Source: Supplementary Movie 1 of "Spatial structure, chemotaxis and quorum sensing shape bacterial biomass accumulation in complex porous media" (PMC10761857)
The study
The authors grow the gut bacterium Escherichia coli under flow in a PDMS microfluidic chip (about 50 µm thick) with an irregular porous structure, and ask how pore structure, flow, chemotaxis and quorum sensing through the signalling molecule AI-2 affect colonization.

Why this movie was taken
It is the wild-type (MG1655) recording; these cells are motile and can make and sense AI-2. A companion movie shows a mutant that cannot make AI-2. The chip was first filled with cells in a buffer that does not support growth, then perfused at constant flow (0.1 µL/min, 37 °C) with sterile minimal medium, with 5 mM glucose in the main experiments. Yellow on black is biomass signal computed from bright-field images, not fluorescence. Gray: solid grains. Red outlines: dead-end pores; cyan outlines: transmitting pores, which carry the flow. One frame per hour; printed clock 2 to 49 h (its zero point is not stated). No scale bar; mean pore size is about 40 µm. Flow direction is not marked.

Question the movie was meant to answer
How do the amount and location of biomass change over time in the two kinds of pore?

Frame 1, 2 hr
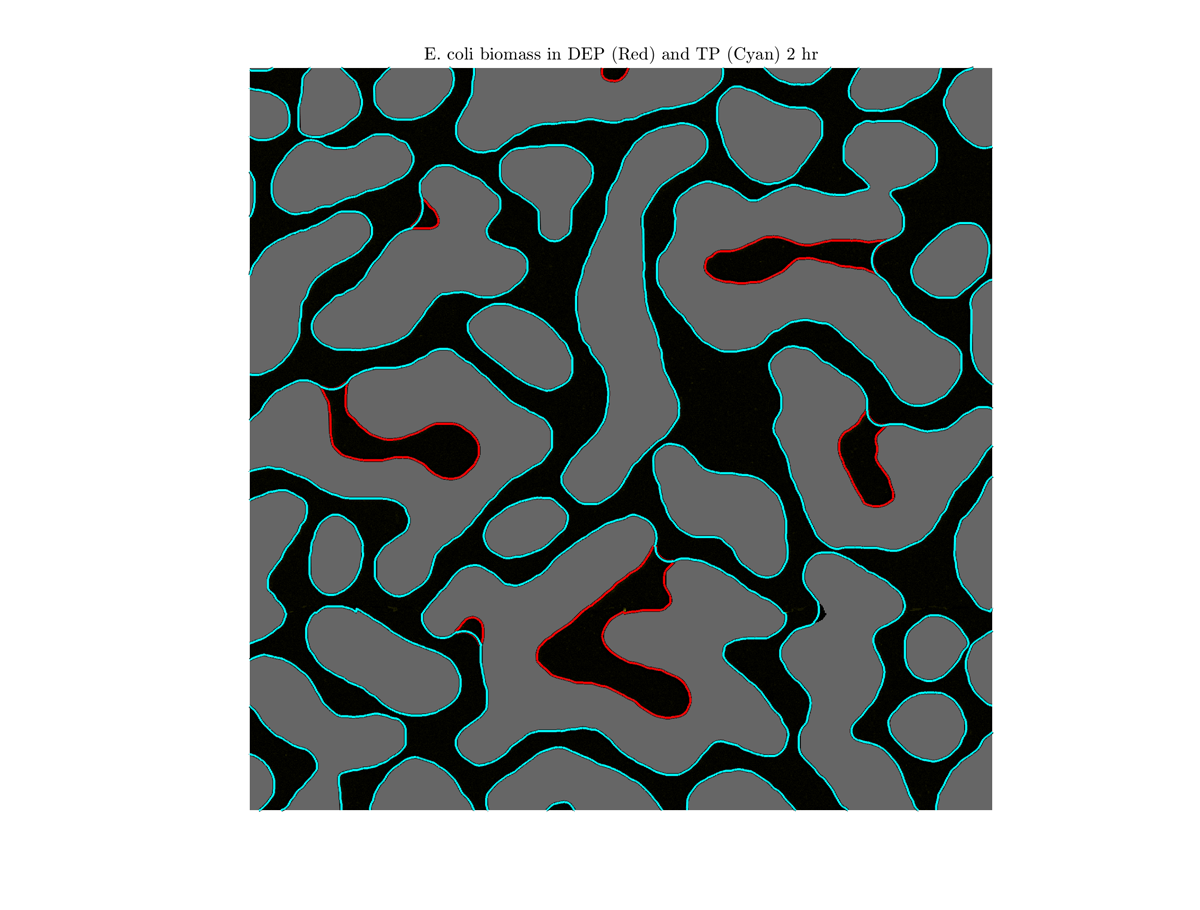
Motile *E. coli* are being grown in a network of pores between solid grains, where two habitats sit side by side. Transmitting pores carry the flow, so they bring fresh glucose but also shear cells and wash them and their secreted molecules downstream. Dead-end pores open at one mouth only and should be nearly stagnant. Glucose can reach their cells by diffusion, probably within seconds to minutes over these distances, which is short compared with a division cycle, at least until dense cells consume it near the mouth. Cells can swim in or out with their flagella. From other work, *E. coli* makes AI-2 through LuxS, senses it through LsrB and the chemoreceptor Tsr, and swims toward it [PMC5056481]. Sheltered pores could therefore both retain growing cells and build up a signal that recruits more, which is what the comparison with the mutant unable to make AI-2 can test.

At 2 h the network holds no measurable biomass in either habitat: the faint background is the same in dead-end and transmitting pores. A speck on the wall of the large V-shaped dead-end pore and faint dashes in several channels lie on one straight line across the field, so they are almost certainly an image seam rather than cells. Seeded cells are probably present but too sparse for this bright-field measure, having only recently left a medium without growth, so neither habitat yet has a visible advantage.

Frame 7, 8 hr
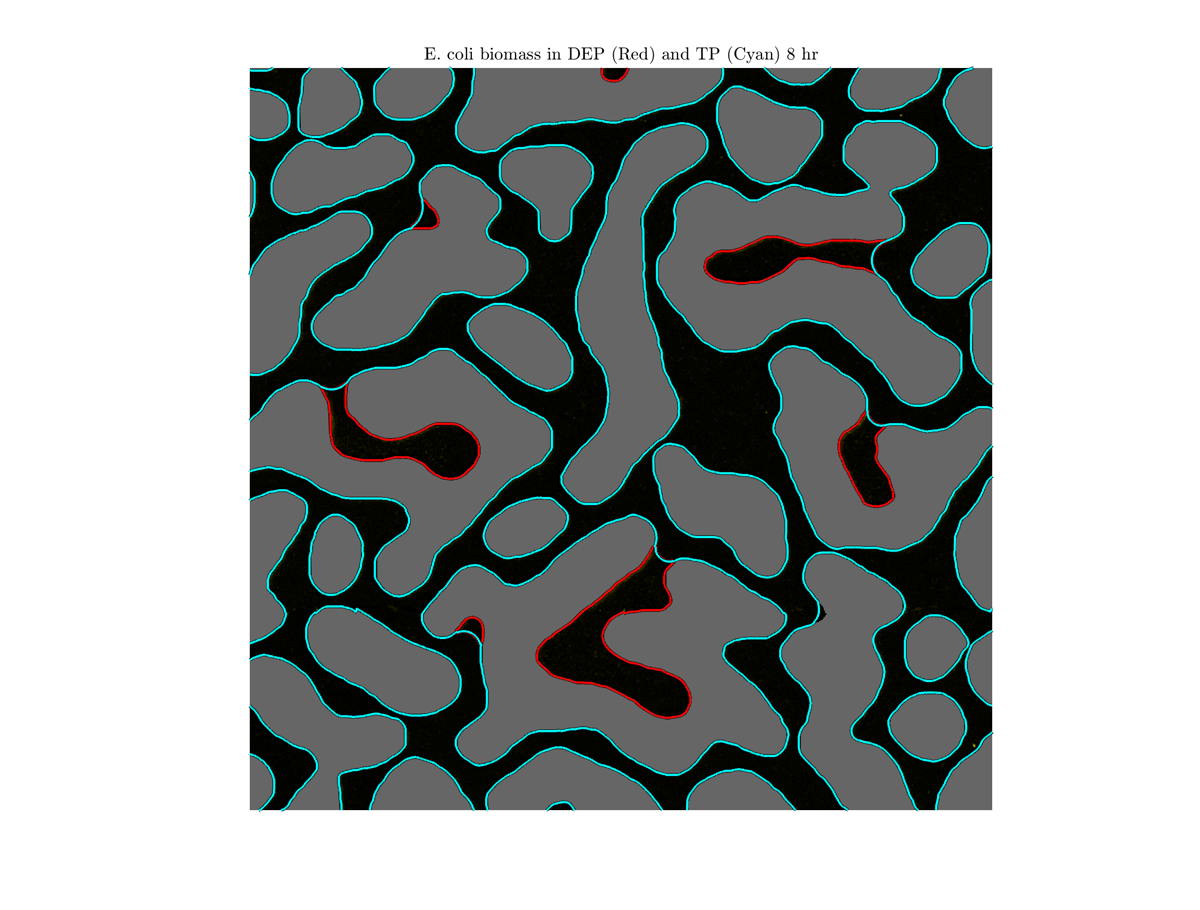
The population is probably already multiplying, but still below what this bright-field measure can detect. Through 7 h dead-end and transmitting pores share the same faint background, and only at 8 h do the dead-end interiors edge above it by a barely measurable margin. In other work, *E. coli* on glucose minimal medium at 37 °C doubles in roughly one to one and a half hours, so several doublings from very few cells could pass unseen.

The companion wild-type recording at single-cell resolution, in a dead-end pore of similar shape, supports this. There about 40 cells at 1 h become roughly 330 by 6 h, while the neighbouring channel changes little. Cells are scattered through that pore, with the blind bulb overtaking the mouth side by 6 h, so division in shelter and inward swimming could both contribute. The two recordings may not share exactly the same clock, so the comparison is approximate. Flow probably removes unattached cells from the transmitting pores faster than they divide.

The seam mark on the wall of the V-shaped dead-end pore brightens at 7 h and dims at 8 h together with nothing around it, so it says nothing about growth. With so few cells, AI-2 is probably too dilute to guide much recruitment yet.

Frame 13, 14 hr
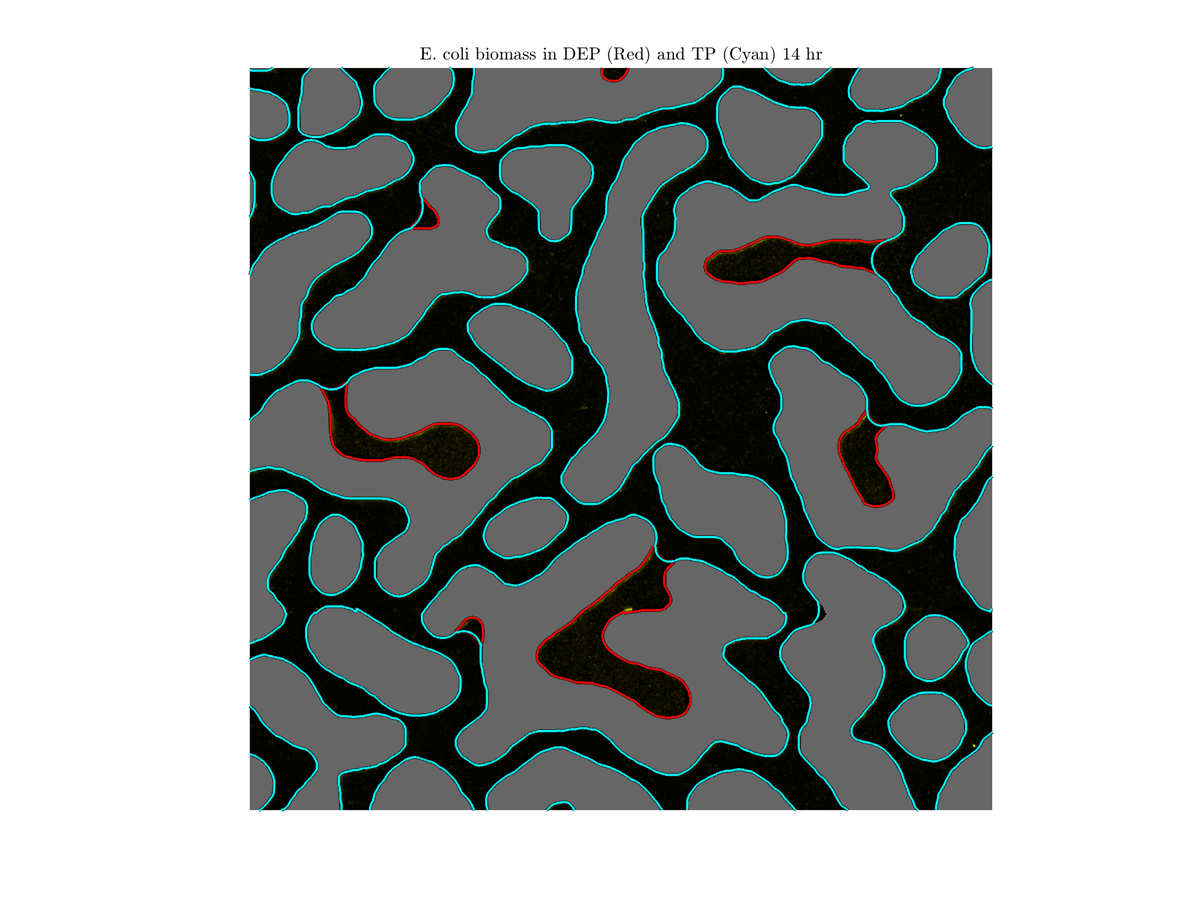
The dead-end pores are becoming the first habitat to hold a measurable population. A faint biomass haze separates from the channel background from about 8 to 9 h, first in the left pore, and by 14 h it tints all four larger dead-end pores, which now read roughly twice as strong as the channels. The transmitting pores have gained only a trace, mostly in the wide central spaces. Shelter is starting to matter: daughters born in nearly still fluid stay, while those born in the channels are probably carried off.

The haze is spread through the pores, including their blind ends, and is weakest just inside the mouths. This suggests mostly suspended, probably swimming cells, not a surface biofilm. Its excess over the channels grows several-fold in these six hours, a doubling of very roughly two hours, which is slower than unrestricted growth would give and leaves room for escape through the mouths. Growth with retention could explain it. Chemotaxis toward accumulating AI-2 may add immigrants, but this movie alone cannot separate the two.

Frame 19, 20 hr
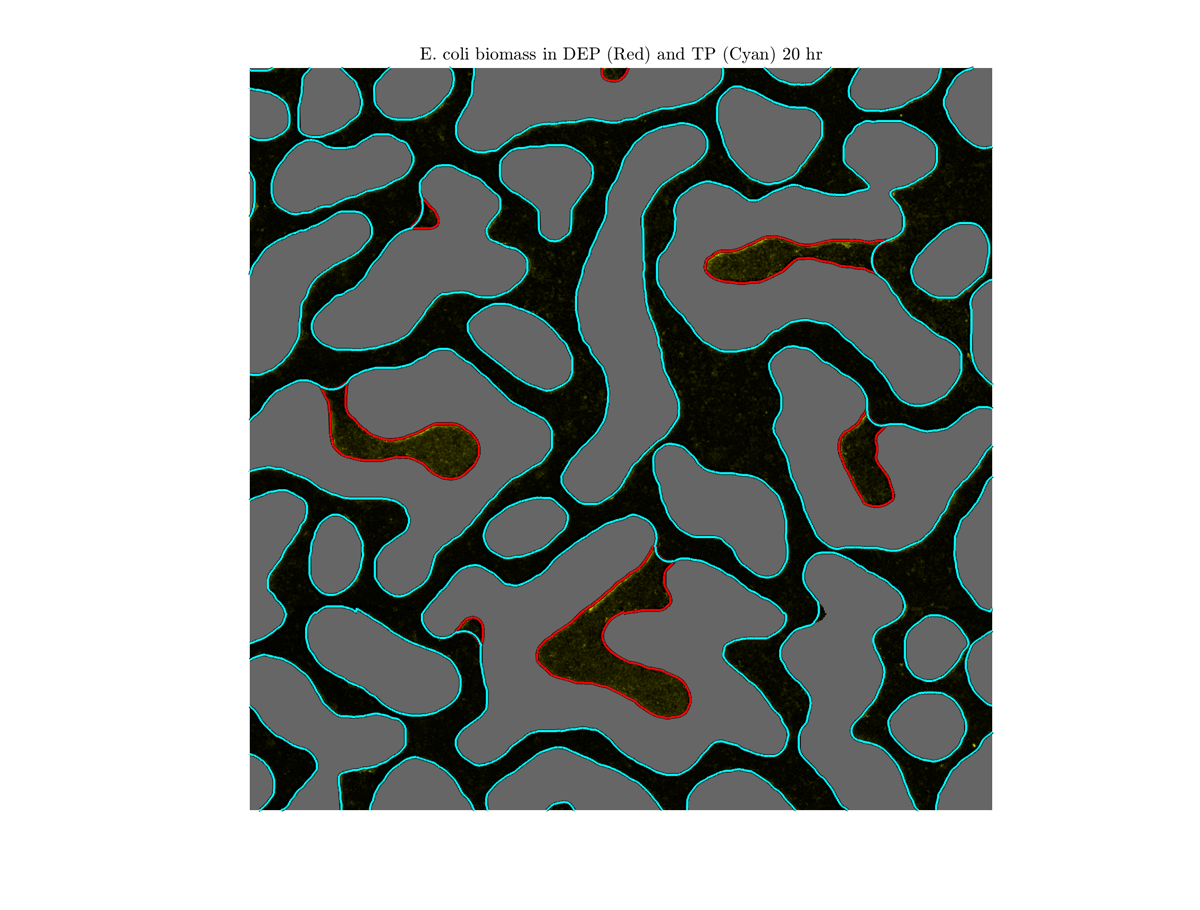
The larger dead-end populations are growing steadily, and the gap with the flowing channels is widening. Biomass signal above the channel level roughly triples between 14 and 20 h in the left, upper and V-shaped pores, with the rounded blind end of the left pore and the deep parts of the other two the strongest. The short right-hand pore nearly stalls, gaining less than half over the same time, so a mouth at one end is not enough: a short pore probably exchanges more of its cells with the flow. The transmitting pores gain only scattered faint speckle, perhaps cells briefly attached or passing through.

Tripling in six hours is slow, since unrestricted hourly doubling would give about 64-fold. Many daughters therefore probably swim or diffuse out of the mouths, or growth is slower than that, although this bright-field measure may not scale linearly with cell number. Escapees could seed the channel speckle. AI-2 should be accumulating in the denser pores, but recruitment remains unproven.

Streaks along some dead-end walls are not good evidence of attachment: the same sides brighten faintly in pores and channels alike, as a small image shift would do.

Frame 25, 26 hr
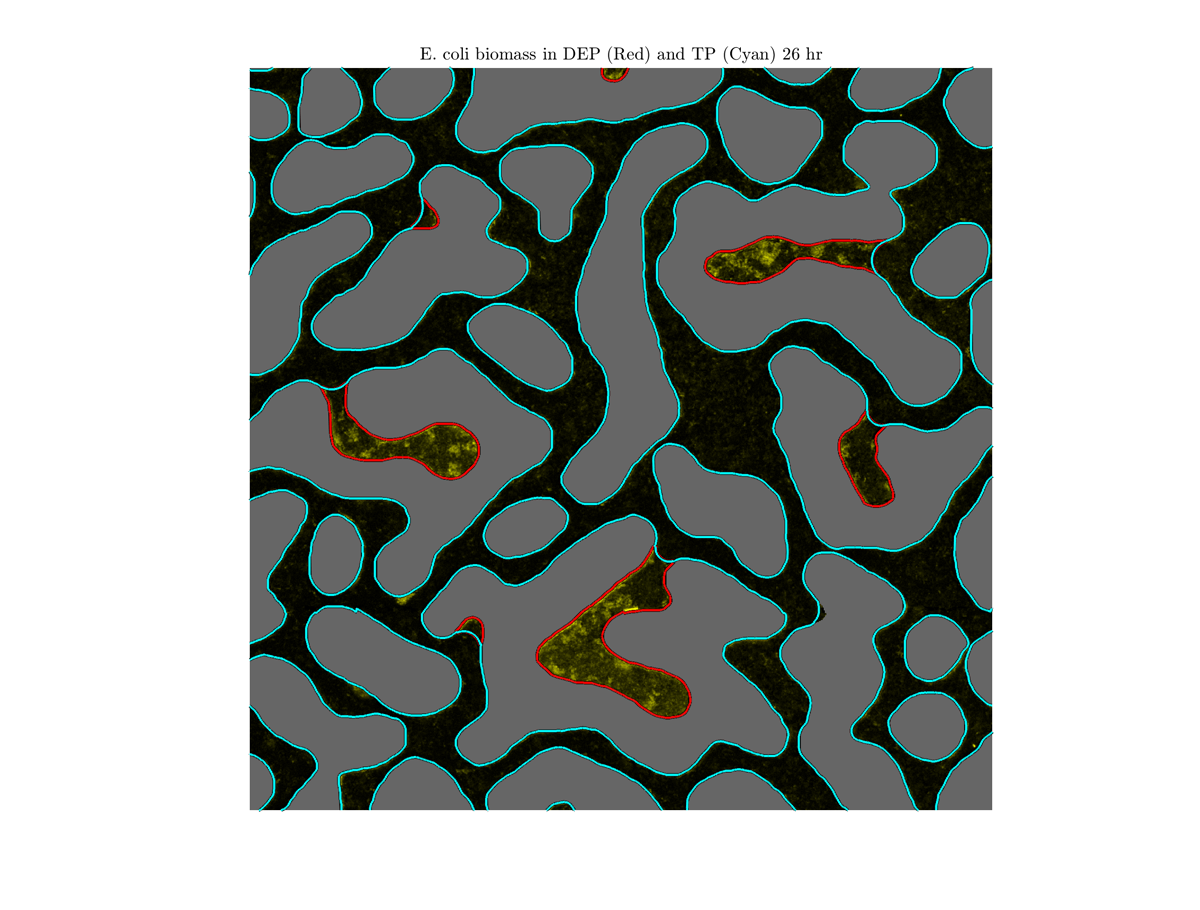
The dead-end populations are changing from a fairly even suspension into clustered communities. The first small clumps stand out at about 21 to 22 h in the upper pore and 23 h in the left pore, and around 24 to 25 h in the V-shaped pore, then strengthen. In the right-hand pore only small clumps hug the walls by 26 h, and the region near the V-shaped pore's mouth stays comparatively sparse.

The clumps are restless. One patch on the neck side of the upper pore's bulb persists from about 23 h, but most others shift, break up or reappear elsewhere from one hour to the next. They are therefore probably loose aggregates of cells, or only weakly anchored, rather than fixed microcolonies growing in place. In other work, *E. coli* aggregates through the adhesin antigen 43, helped by motility and chemotaxis toward AI-2, and those aggregates stay dynamic because cells join and leave reversibly [PMC5056481]. That fits denser, still pores clumping first, but the movie does not show AI-2. Clumping would probably reduce escape through the mouths.

Channel speckle rises by about a third and stays faint. A small patch at one grain tip by 25 to 26 h suggests cells can lodge where local shear is low.

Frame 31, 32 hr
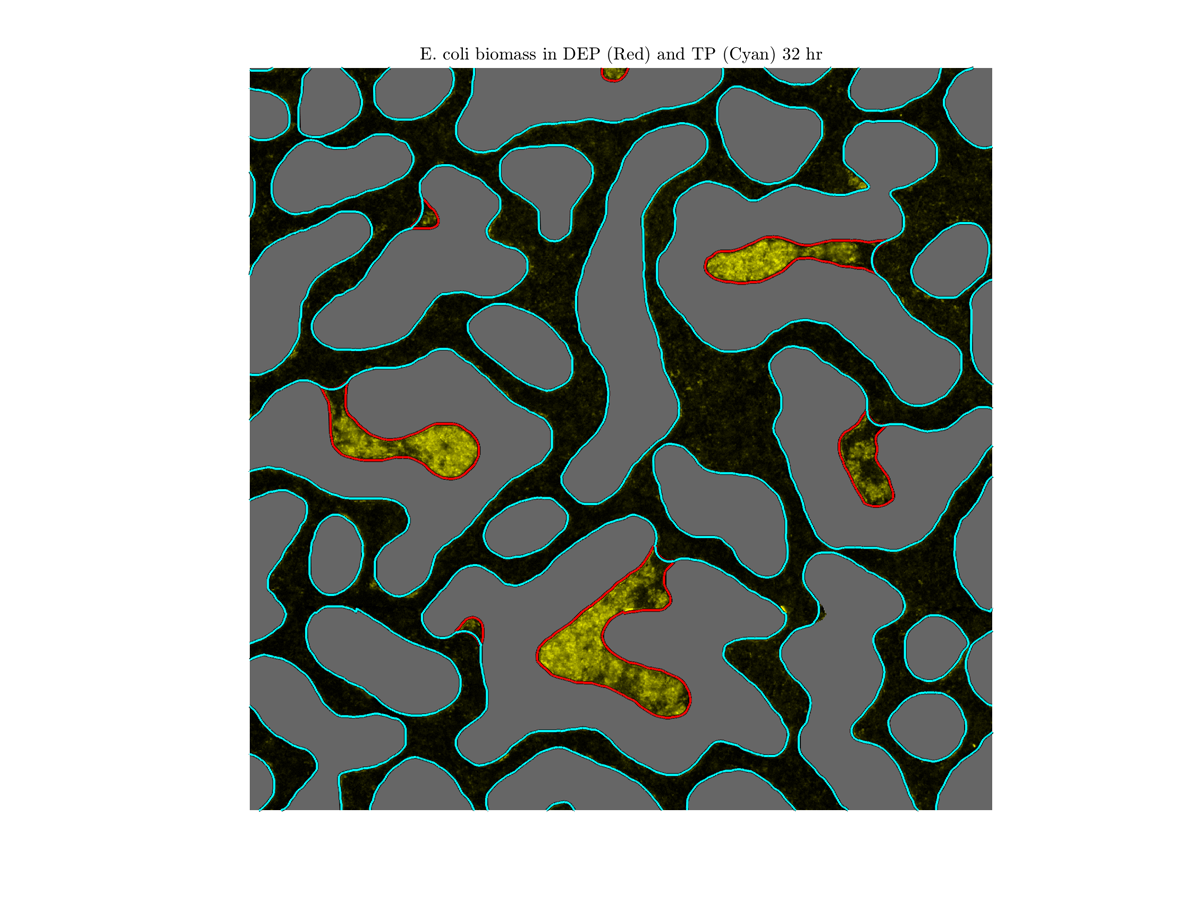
The clumps are growing and merging into dense communities deep in the dead-end pores. Between about 28 and 31 h the blind ends of the upper and left pores fill almost completely, and the bend of the V-shaped pore fills by about 30 to 32 h. The short right-hand pore, still behind, has clumps that began along its walls and now spread across it, covering less than half of it at 32 h.

The stretches nearest the mouths stay patchy or dark. Glucose enters through the mouth, so supply alone would favour cells there. Retention therefore probably matters more: in other work, flow curls into vortices at the entrance of dead-end pores while transport deeper in is mainly diffusion [PMC9250523], so cells near the opening are more easily carried off while deep cells keep their daughters. AI-2 should also be highest in the blind ends and could draw swimmers inward and promote clumping, but local growth could give the same pattern.

Depth is not always an advantage, though. The V-shaped pore's innermost tip matched the bend at 25 h but then fell behind it, and from 30 h it barely gains while the bend keeps thickening.

Channel biomass remains sparse. A small patch gains ground from about 30 h at a narrow pinch between grains near the upper pore, where flow is probably slow. The grain-tip patch has dwindled, so that foothold was temporary.

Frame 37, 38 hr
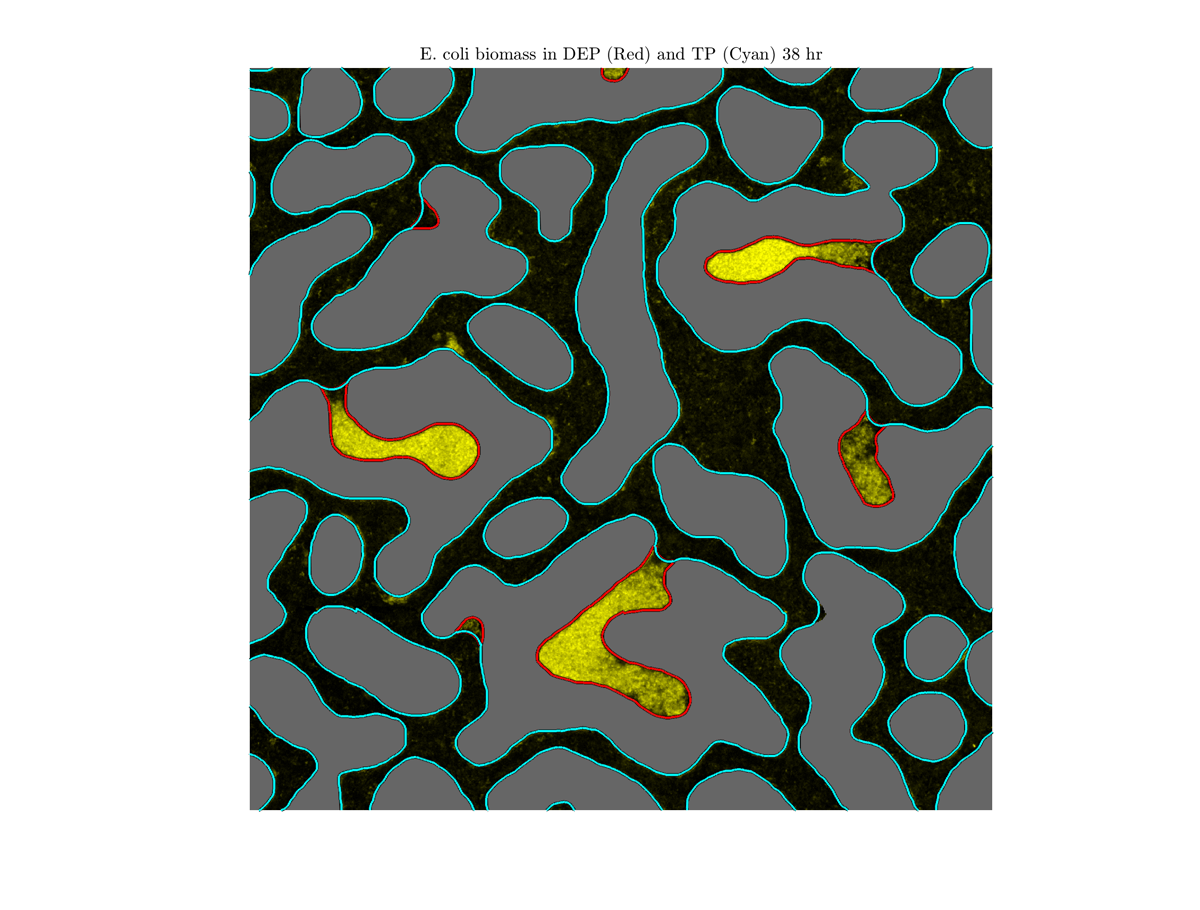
The deep dead-end communities are consolidating: separate clumps merge into nearly continuous populations that keep thickening. Gaps in the left pore, apart from the stretch just inside its mouth, close by about 35 h, and biomass signal in the upper pore's blind end keeps climbing through 38 h. Because the signal is projected through the chip's depth, this probably means cells stacking or packing more tightly. Deep biomass is still rising there, so glucose has probably not run out, although inward swimming and aggregation could also contribute.

The upper pore's density drops beyond its narrow neck, which probably limits escape and AI-2 loss. The short right-hand pore still has gaps but is filling. The V-shaped pore's blind tip thickens only slowly, and from about 36 h its fine pattern stops changing from hour to hour. Cells there are therefore no longer swimming or rearranging as the earlier clumps did; they are probably packed or stuck in place.

A shallow dead-end notch in a grain above the left pore loses its small clump after 32 h, so being a dead end is not enough: depth probably matters for shelter.

From about 35 h, new channel patches take hold on the grain around the left pore, one growing to 38 h, perhaps founded by escapees lodging where shear is low. Most channel space remains sparse.

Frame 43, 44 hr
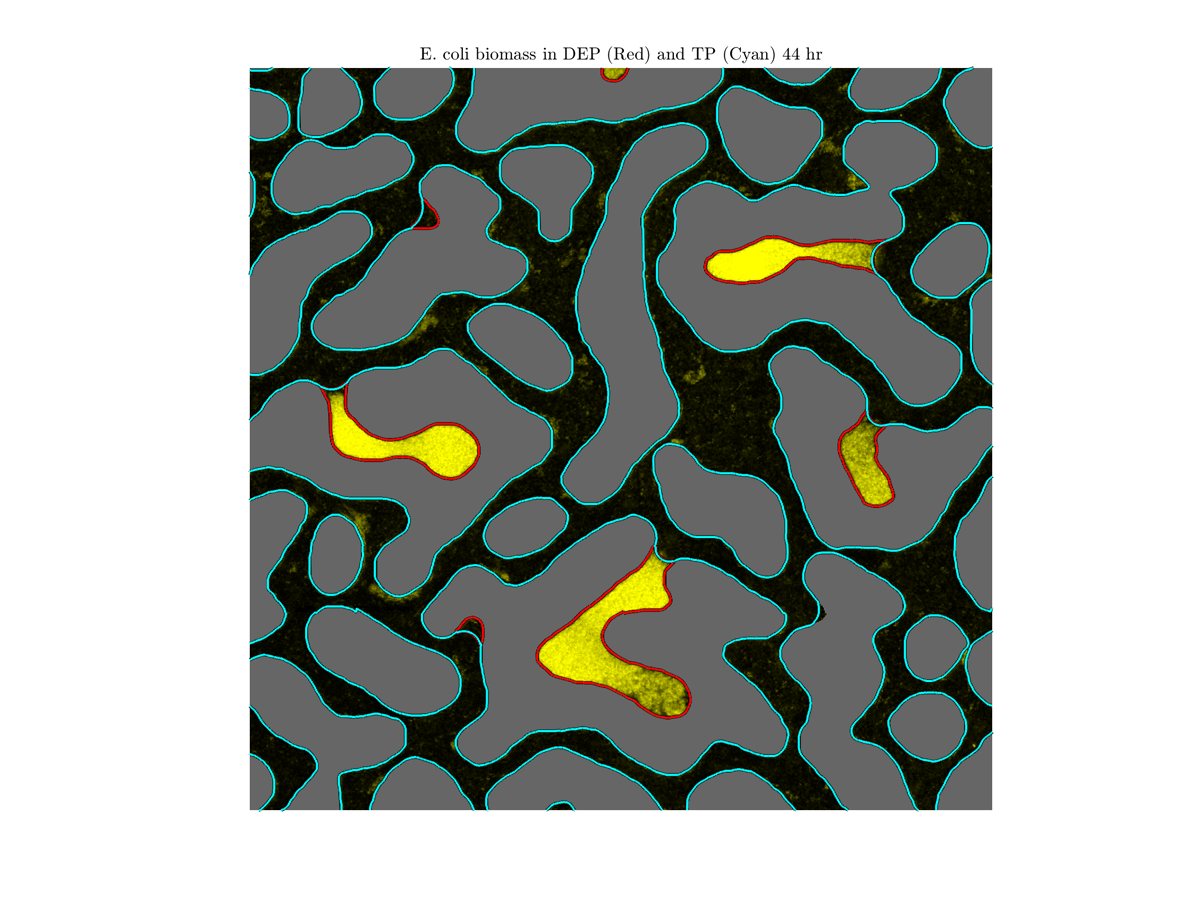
The dead-end populations are now expanding outward toward their mouths. In the left pore the dense front advances up the stem until the stem is at least as dense as the rounded blind end. In the V-shaped pore the upper arm near the mouth brightens by more than half from 38 to 44 h, while the lower arm's blind tip hardly gains and keeps exactly the same fine pattern. That tip now looks arrested, neither growing nor rearranging. This weakens my earlier emphasis on retention: in the V-shaped pore, dense cells nearer the mouth probably now consume glucose first, leaving the deepest cells short, although oxygen shortage or waste could do the same. Once packed, cells near the mouth may also resist washout by sticking together.

The upper pore's blind end still climbs until the display is nearly saturated, so further gains there would be hidden, while the stretch outside its neck fills too. From about 42 h cells first spill past this pore's mouth as a small, unsteady tuft, which has shrunk again at 44 h. The short right-hand pore closes most of its gaps by about 41 h, catching up late.

A second shallow notch, beside the V-shaped pore, loses its clump between about 38 and 41 h. Some channel patches come and go, such as the one above the left pore, while those at the pinch near the upper pore and beside the small left grains persist, so lodging is lasting only in some places.

